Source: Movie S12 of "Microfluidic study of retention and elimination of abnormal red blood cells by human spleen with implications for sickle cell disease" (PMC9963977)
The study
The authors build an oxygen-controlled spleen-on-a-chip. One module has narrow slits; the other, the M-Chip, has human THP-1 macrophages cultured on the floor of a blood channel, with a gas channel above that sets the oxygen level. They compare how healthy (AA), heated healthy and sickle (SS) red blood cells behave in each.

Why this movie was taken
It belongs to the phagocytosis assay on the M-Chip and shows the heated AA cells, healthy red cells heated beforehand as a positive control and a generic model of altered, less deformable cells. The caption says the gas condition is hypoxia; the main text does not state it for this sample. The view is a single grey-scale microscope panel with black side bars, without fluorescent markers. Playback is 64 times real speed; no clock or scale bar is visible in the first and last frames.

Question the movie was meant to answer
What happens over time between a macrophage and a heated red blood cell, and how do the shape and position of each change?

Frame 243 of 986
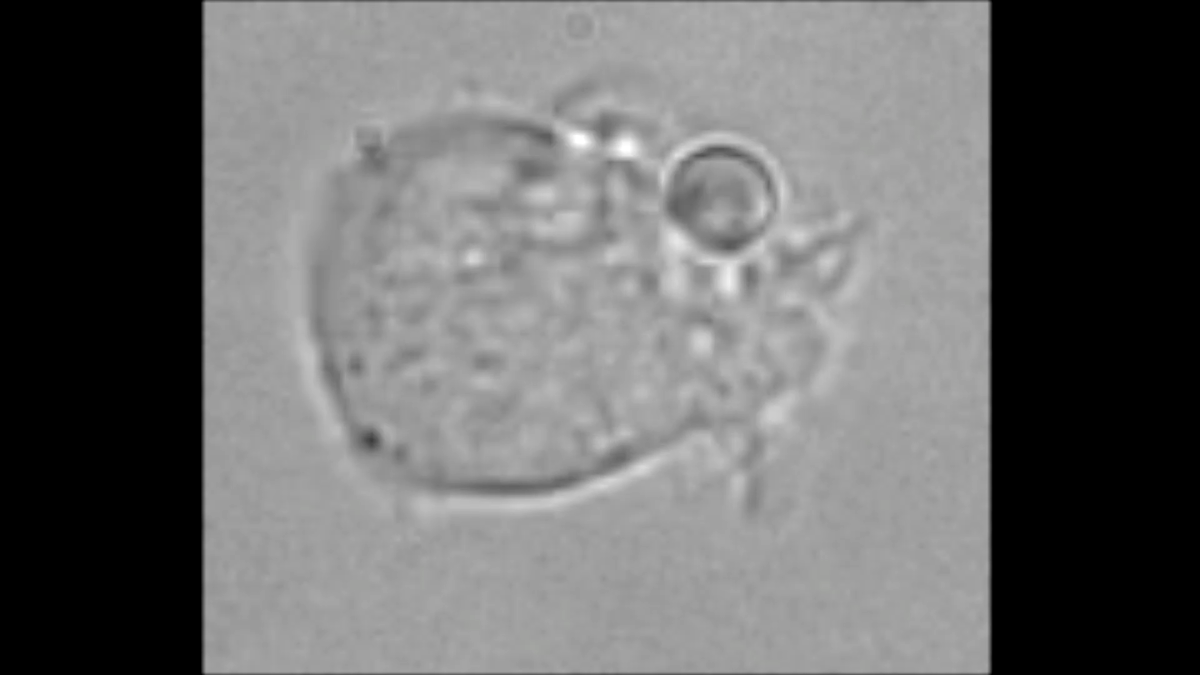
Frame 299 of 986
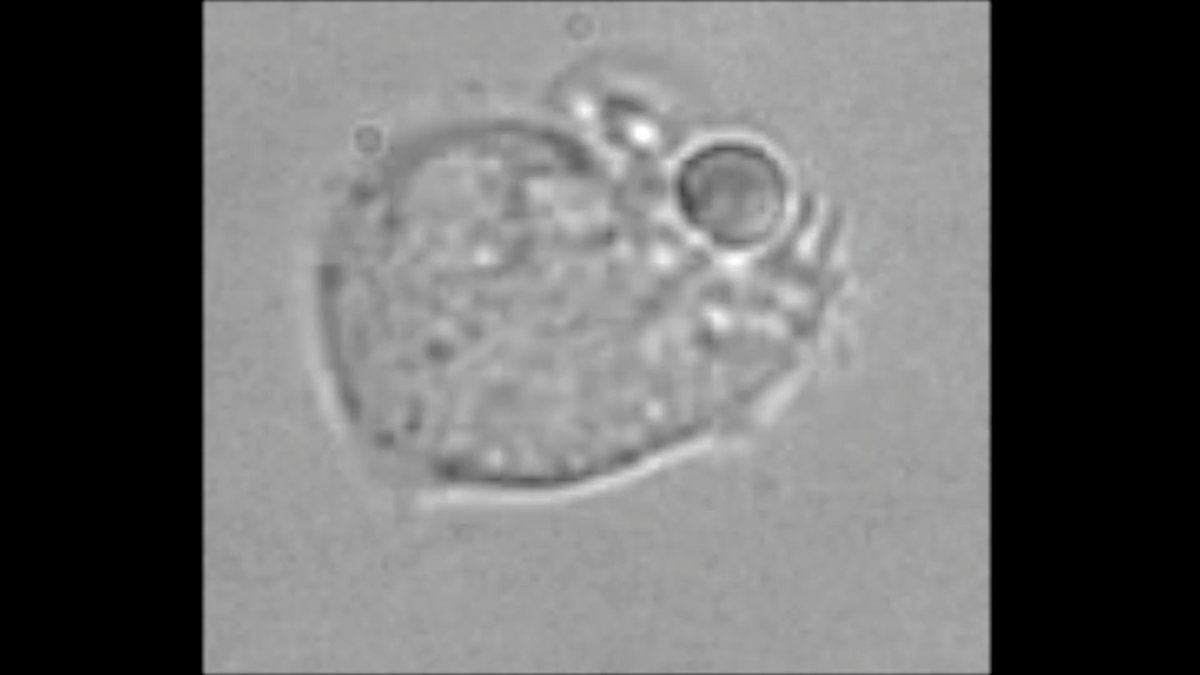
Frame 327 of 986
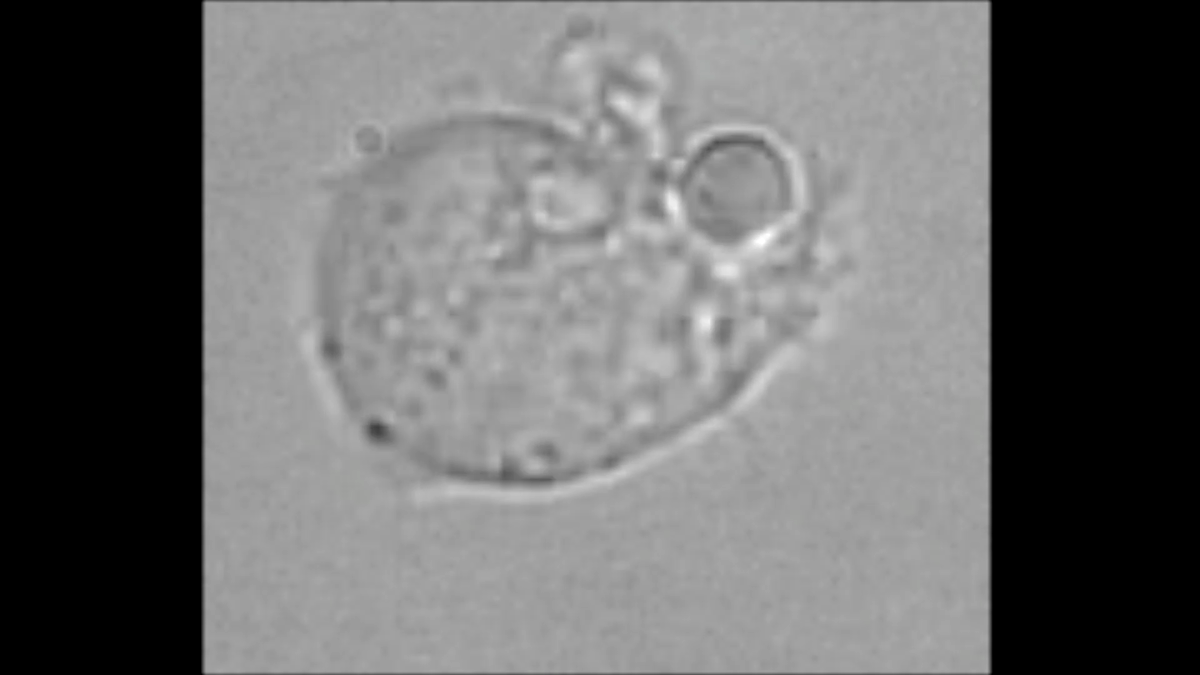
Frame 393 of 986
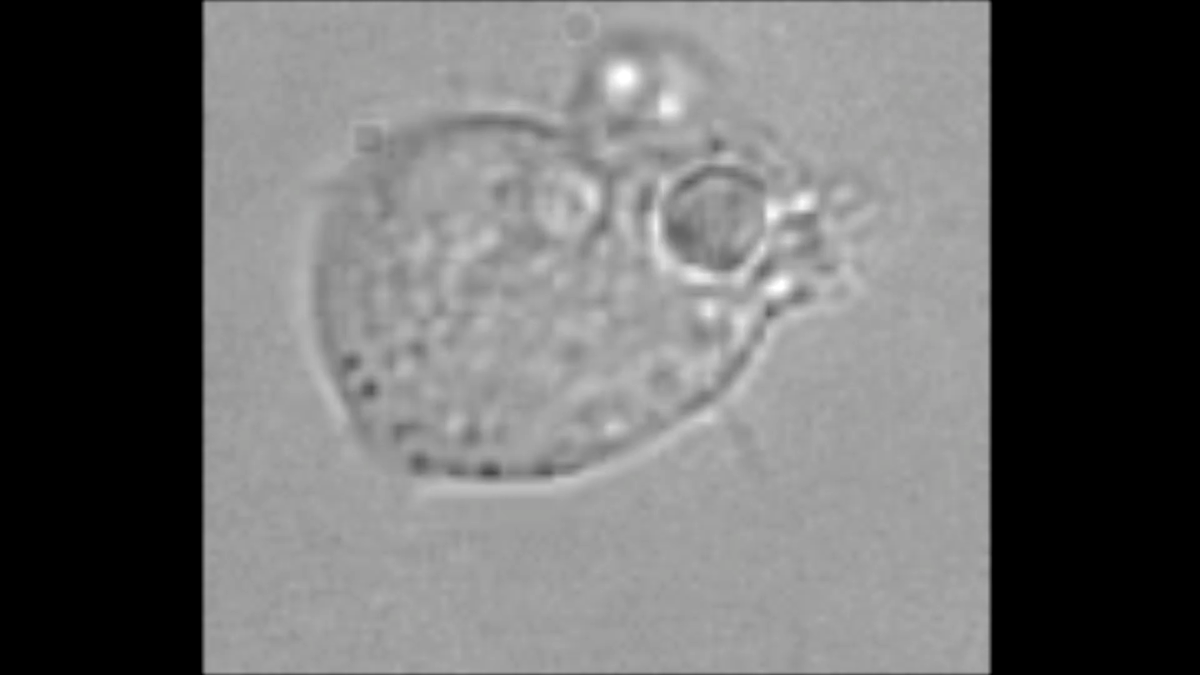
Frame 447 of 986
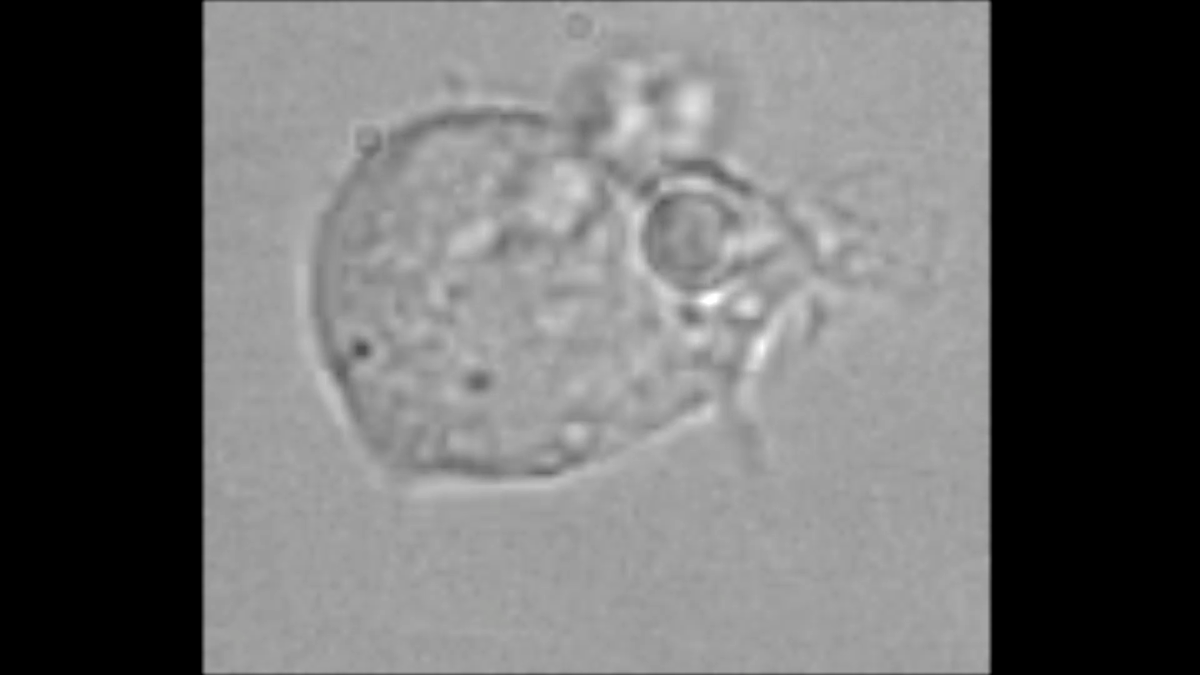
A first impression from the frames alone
Red cell is squeezed into an oval just before it enters, then recovers its round shape. Seen: the target is round at 327, slightly distorted at 338, a slanted oval with straighter sides at 366, and round again by 393-422 as it moves inward. Established: macrophages can constrict soft targets with actin protrusions and myosin (PMC8585483). Inference: the cup or flanking folds grip the cell before pulling it in, and the heated cell keeps some elasticity although heating is meant to make it less deformable. The ordering (squeeze, then entry) is the interesting part, because the squeeze may be a mechanical test or a trigger. A tilt of a non-spherical cell is the main alternative.

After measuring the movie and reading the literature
Heated red cell is squeezed before being swallowed
In the one heated red blood cell filmed, the cell was drawn out into an oval at a macrophage's edge over about a minute and a half, then moved inward and became nearly round again within about 50 seconds, which fits a still-elastic cell being gripped and slipping inside, although the force itself was not imaged.

A macrophage holds a heated red cell at its ruffled front for about twelve minutes before taking it in. The claim is that the red cell becomes oval just before entry and then regains its round shape. There is one heated-cell event to judge by, with no actin or myosin label and no 3D view, so the shape change can be confirmed but its cause cannot.

The oval is real. The outline is near-round for 325 frames (aspect ratio 1.05±0.02), climbs to 1.33 at frame 373, and is near 1.03 at 397. Only then does it exceed 1.15. On synthetic ovals the method reads slightly low. The long axis grew while the short axis shrank. A tilting rigid disc cannot lengthen and a tilting rod cannot narrow; a rigid three-axis body remains possible.

The order is informative. The cell stays put while it elongates, starts moving inward at the peak, and rounds as it moves, while the macrophage's rear edge hardly shifts. Its long axis (134°) lies along its later path (131°). Sideways constriction followed by elastic slip would give this; pulling along the path could too.

Two results are less tidy. A slight oval persists, and projected area drops by about a tenth after the recoil and returns only later. Focus may explain that, but it differs from the immediate size recovery described for gel beads.

Other movies agree in kind, by eye, in 3 of 5 opened: sickle-patient cells become an hourglass in S8, a long body that rounds inside in S10, and distorted in S7. In S9, not engulfed, the cell reaches 1.245 briefly but shows no sustained oval. Its contour is poor at the contact side, so this is one weak control. S14 was too crowded.

The paper does not discuss or measure the oval, but Fig. 4D prints this event, mirrored, with the oval visible at 13'00" and 13'30". Supplement Fig. S2 shows only the S9 cell.

The phenomenon is known in principle. Vorselen and colleagues describe soft beads deformed, then suddenly taken in with recovery of the sphere. Walbaum and colleagues show human red cells squeezed during uptake. What remains new is one timed example in a heat-stiffened red cell.

Verdict: a well-measured single case of a known kind. The idea that squeezing tests stiffness or triggers entry is unsupported. Graded heating, with and without myosin inhibition, in 3D and in many cells, would test it.

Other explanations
1. Pulled along the entry axis by a tether or the cup base rather than squeezed from the sides (about 20%). For: elongation is parallel to entry; a dark contact point lies at the inner left side. Against: both flanks are straight and the inward end is not drawn to a point. One focal plane cannot separate this from squeezing; both may act.
2. Rigid non-spherical cell that rotates (about 6%). Against: a tilting disc cannot show a major axis longer than its face-on diameter, yet it grew from about 56 to 64 px; a tilting rod cannot narrow below its end-on diameter, yet the minor axis fell from about 53 to 49 px. A three-axis rigid body is not excluded without 3D; it would have had to keep a near-round view for 325 frames while moving about 60 px.
3. Focus or optical change (about 4%). Against: the two axes change in opposite directions while area changes about 3%. It may explain the later, reversible area drop.
4. Contour error near the folds (about 2%). Against: the oval is plain by eye and printed in Fig. 4D.
5. Flow shear (about 3%): flow was not measured. The cell did not shift before entry, and the macrophage's rear stayed put.

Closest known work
Nearest, opened: PMC8585483, Vorselen 2021. Macrophages squeeze IgG-coated soft gel beads; 'popping' is gradual deformation, then sudden translocation with immediate recovery of spherical shape and volume, including sudden completion of engulfment (Fig. 6 supplement 1, Video 9); much rarer for stiffer 6.5 kPa targets. Same: squeeze, jump, recovery order. Differs: gel beads, mouse cells, dumbbell shapes, 3D and actin labels; here a heated human red cell, THP-1, a mild oval, slower, with delayed area recovery.
Opened: PMC7948798, Walbaum 2021. Human red cells modestly deformed by normal macrophages in IgG uptake, or squeezed to an hourglass and then rounded in sinking uptake. Differs: opsonised, unheated cells, mouse macrophages.
PMC8585483 cites older reports of phagocytes deforming red cells (Swanson 1999, Araki 2003; not opened). PMC6946705, PMC12869388, PMC13696960: seen in search only.
Left as new: only the timed record of one heat-stiffened red cell doing this.

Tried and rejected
A clipped-gradient contour underestimated synthetic ovals (1.3 read as 1.185) and was replaced; a rewritten path search failed its synthetic test and was dropped. S9 contours before about frame 750 fell on empty background and were excluded; later ones are uncertain on the contact side: median AR 1.076, 95th percentile 1.175, maximum 1.245, longest run above 1.15 38 s against about 107 s in S12. Trogocytosis as the cause of the area drop is disfavoured because area returns. Dust tracking was unreliable. Literature searches found no report of heated-cell squeezing; they cover only openly licensed titles and abstracts.

